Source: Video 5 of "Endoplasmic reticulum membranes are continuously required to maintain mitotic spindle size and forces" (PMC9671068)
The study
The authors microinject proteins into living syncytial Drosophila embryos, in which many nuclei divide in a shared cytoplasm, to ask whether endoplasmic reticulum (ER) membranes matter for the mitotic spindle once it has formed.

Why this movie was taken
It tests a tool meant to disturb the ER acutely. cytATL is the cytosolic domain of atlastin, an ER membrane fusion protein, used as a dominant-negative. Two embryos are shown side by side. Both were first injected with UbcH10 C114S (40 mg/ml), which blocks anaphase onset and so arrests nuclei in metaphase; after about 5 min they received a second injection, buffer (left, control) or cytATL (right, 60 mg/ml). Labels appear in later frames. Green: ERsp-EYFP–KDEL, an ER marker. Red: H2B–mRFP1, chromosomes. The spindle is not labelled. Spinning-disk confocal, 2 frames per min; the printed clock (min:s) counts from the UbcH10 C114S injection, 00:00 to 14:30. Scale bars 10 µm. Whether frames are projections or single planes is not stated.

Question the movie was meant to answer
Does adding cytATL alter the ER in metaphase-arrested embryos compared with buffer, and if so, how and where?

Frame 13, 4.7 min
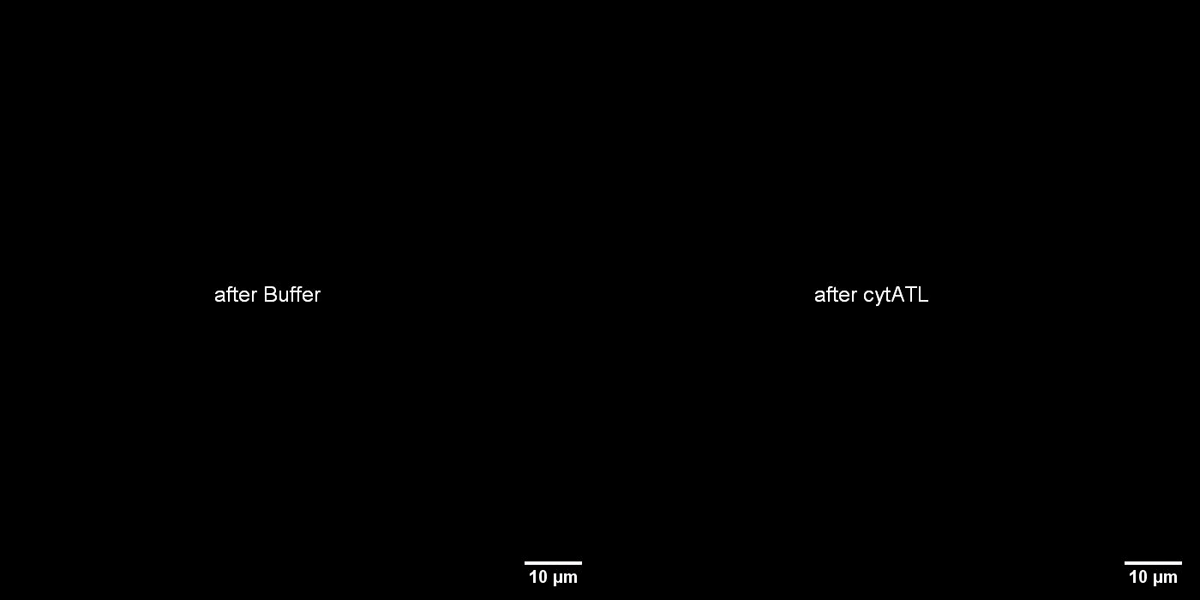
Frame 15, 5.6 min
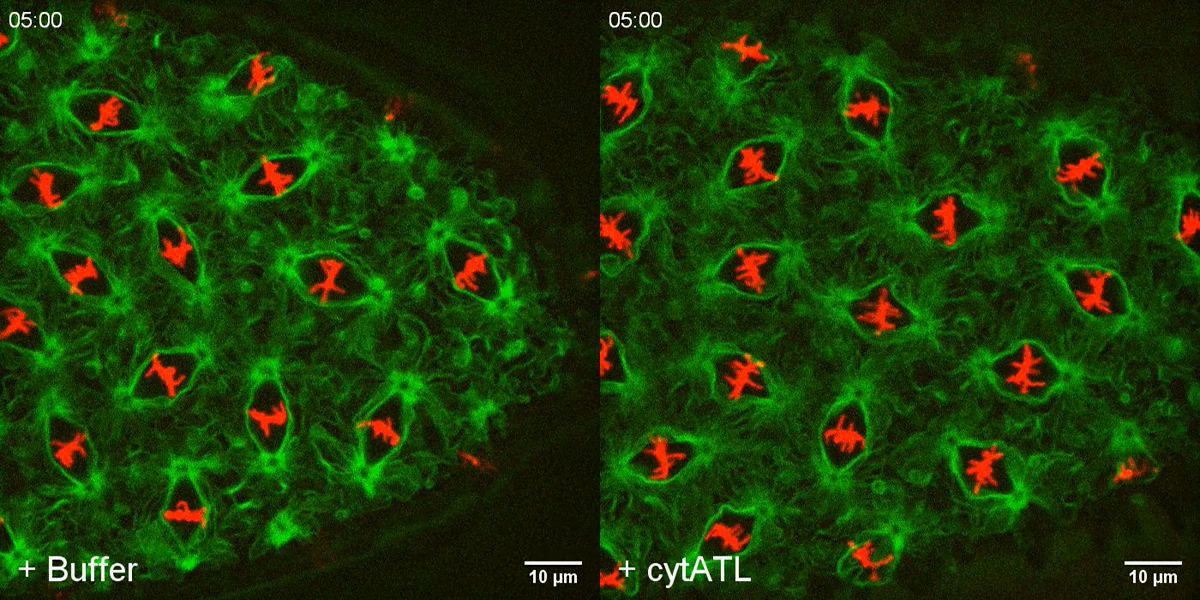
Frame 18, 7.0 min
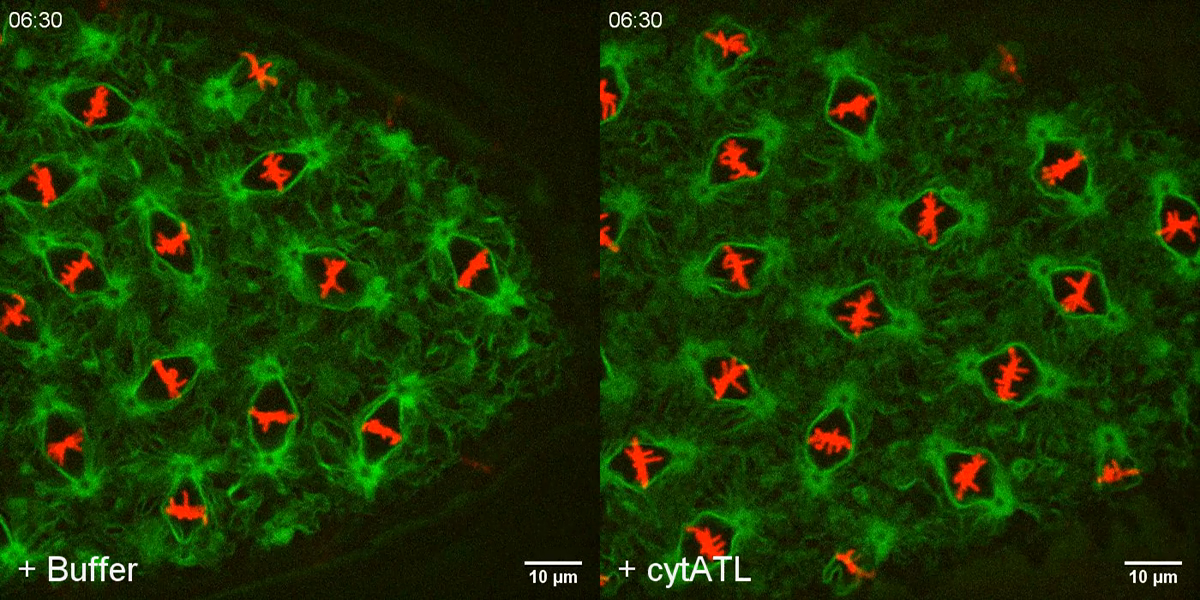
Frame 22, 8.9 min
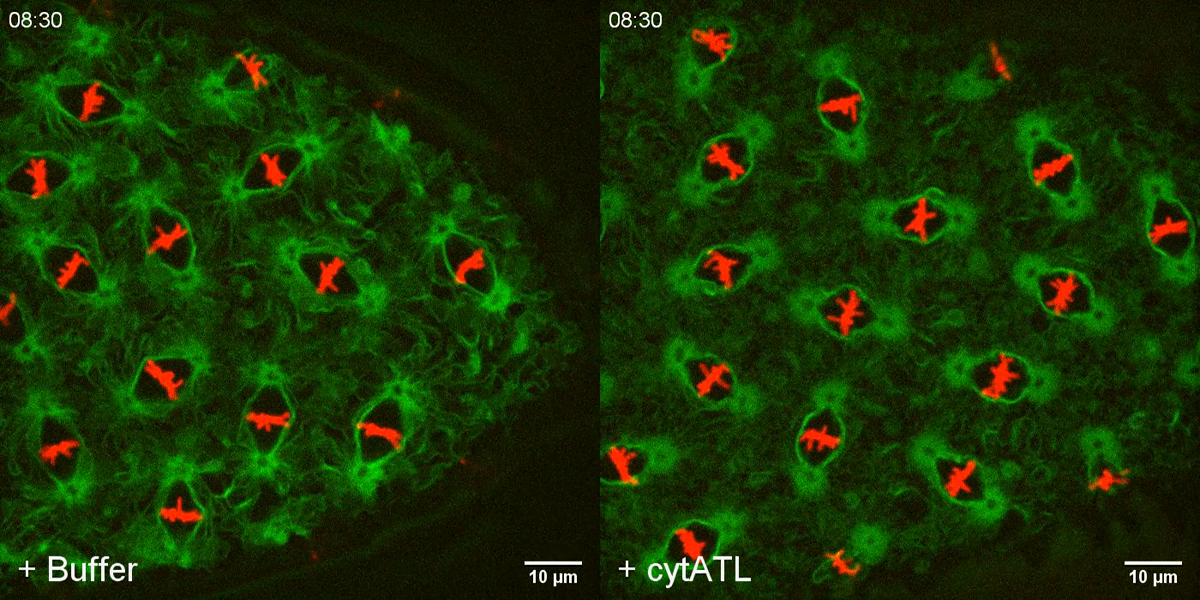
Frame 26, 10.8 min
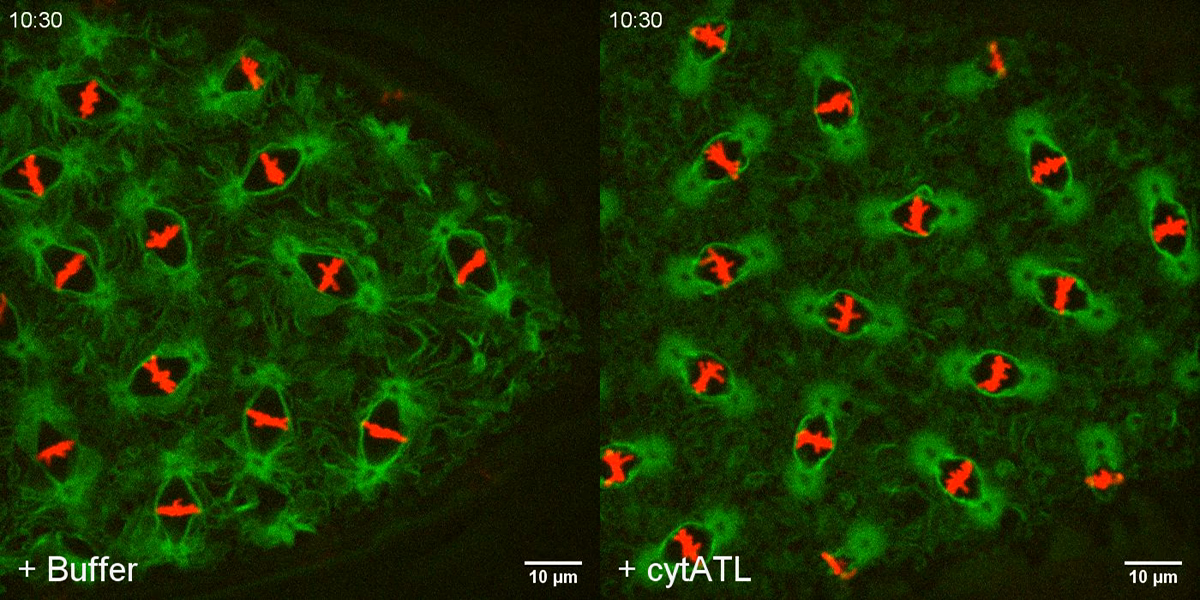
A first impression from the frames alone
Polar ER remodels in two phases: radial fans contract to tight rings around the dark centres, then the rings broaden into wide, smooth collars. Seen: between 5:00 and 6:30 the fan of KDEL-marked strands retracts and several poles carry only a tight ring around the dark centre. Between about 7:00 and 10:30 those rings become wide, hazy, fairly uniform discs, while the surrounding cytoplasm dims. Control poles keep uneven rays. Known: fly polar ER needs astral microtubules. Inference: losing the network and collecting membrane may be separate processes, with detached pieces gathering later up to a limit set by the aster. The similar collar size from pole to pole suggests a cytoskeletal length scale and not random debris.

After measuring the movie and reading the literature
ER at spindle poles condenses, then becomes a halo
After an ER-fusion blocker is injected into one arrested fly embryo, ER label first becomes denser near each centrosome while outer strands fade, then fills a broad smooth halo; the halo grew in the one other embryo where its growth could be timed, but the early step did not clearly repeat.

The early step of this finding did not clearly repeat. In Video 6, the only other movie that follows a cytATL embryo from the start, the outer band does not fall at the matching time (8/23 poles); a later window, chosen after looking, gives 11/23. The tests that would show mechanism (photoconversion, microtubule removal, a membrane marker) cannot be run on these movies.

In Video 5 the sequence is real, with a correction. In metaphase the ER forms an envelope round the spindle and a fan of strands round each centrosome. Soon after cytATL, signal within 2.5 um of the centrosome rises in 23-24 of 24 poles and falls at 3.5-4.5 um in 20 of 24; 19 of 24 poles do both, against 3 of 18 in buffer. The edge does not move, so the 'tight ring' is a dense core left by fading rays. From about 6.75 min the core stops rising and the 2.5-4.5 um zone fills in 24 of 24; the edge goes from 2.8 to 3.6 um. Band ratios, focus and centring checks support this, although the early outer loss is marginal in the 12 clearest poles (p=0.08).

Where the signal comes from is less tidy than the average profile suggests. Gain inside 4.5 um and loss at 4.5-8 um occur together in 22 of 24 poles, but balance closely in only 13. The spindle flank also loses signal in 11 of 11 spindles, and a fixed box round the spindle gains 13% net. The halo therefore seems fed by the nearby shell, the shrinking envelope and regions beyond. Movement itself was not seen.

Whether there are two processes is doubtful. Loss of rays is one smooth decay across both phases, so one process is more likely. Aster size as the limit is not supported: end radius is 3.0 to 4.2 um across four embryos, and tubulin shows no matching edge, in a weak test. Fig S6 adds a caution: a similar faint haze appears in the PACT channel of the cytATL cell, of unknown origin.

The halo is in the paper, in text and Figs 3C, 4C and 5C. Fragmentation after atlastin inhibition, microtubule-dependent polar ER and excess polar ER after Rab1 loss are published. What remains new is a time order in one embryo and a rough account of the source: modest.

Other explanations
1. One continuous process, sampled at different rates (about 60% for the sequence). For: single decay of angular CV; Video 6 broadens gradually. Against: outer band and pixel CV reverse direction in Video 5.

2. ER from the shrinking spindle envelope feeds the halo (about 50% as a contributor; rises after the new test). For: flank signal falls 113 to 84 in 11/11 spindles as pole spacing falls 15.2 to 13.4 um; bright triangles at envelope-pole junctions. Against as sole source: the outward shell also loses (11/11), and the flank region itself shortens with the spindle.

3. Recovery from the second injection or focus (about 10% for all, about 25% for the early step alone). For: it starts at the first frame after an ~85 px shift and did not clearly repeat. Against: flat buffer, stable chromosome sharpness.

4. Halo is not specific to ER membrane: crowding, organelle exclusion, bleed-through or KDEL leak (about 15%). For: Fig S6 shows a faint haze of about 3-4 um radius, by eye against the bar, in the mRFP1-PACT channel round centrioles of the cytATL cell, absent in buffer. The legend does not mention an ER marker, so origin is unknown. Untestable here.

5. Bleaching or background contrast (about 5%). Against: band ratios change only in cytATL.

6. Mis-centring (about 5%). Against: a check.

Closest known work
Nearest: PMC9671068 (source, passages read). Same experiment and same halo endpoint. Left as new: order of core densification then halo growth in one embryo, halo radius, and which nearby regions lose signal.

PMC5021524 (passages read): atlastin inhibition, including cytosolic fragments, gives vesicles or unbranched tubules; no spindle-pole halo.
PMC10690056 (passages read): Rab1 loss gives excess ER at fly embryo poles and mini-spindles, rescued by dynein inhibition; chronic, no such sequence in passages read; cites the source paper.
PMC6932760 (passages read): polar Rtnl1 in fly embryos needs astral microtubules, largely without dynein; no fusion block.
PMC6713755 (passages read): ER moves to centrosomes on microtubules without dynein in fly spermatocytes.
PMC4554919 (listing only).

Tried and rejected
Contraction of the half-maximum edge (rejected). A closed local balance (held on average, failed per pole and in a fixed box). Wave of onset from one side (Spearman x -0.10, y 0.36, both n.s.). Tubulin as aster ruler (no shoulder, weak test). Focus, saturation, bleaching, mis-centring as full cause. Two scripts failed and were rerun (a check as 22, a check as 42). Inward flow was not measured.

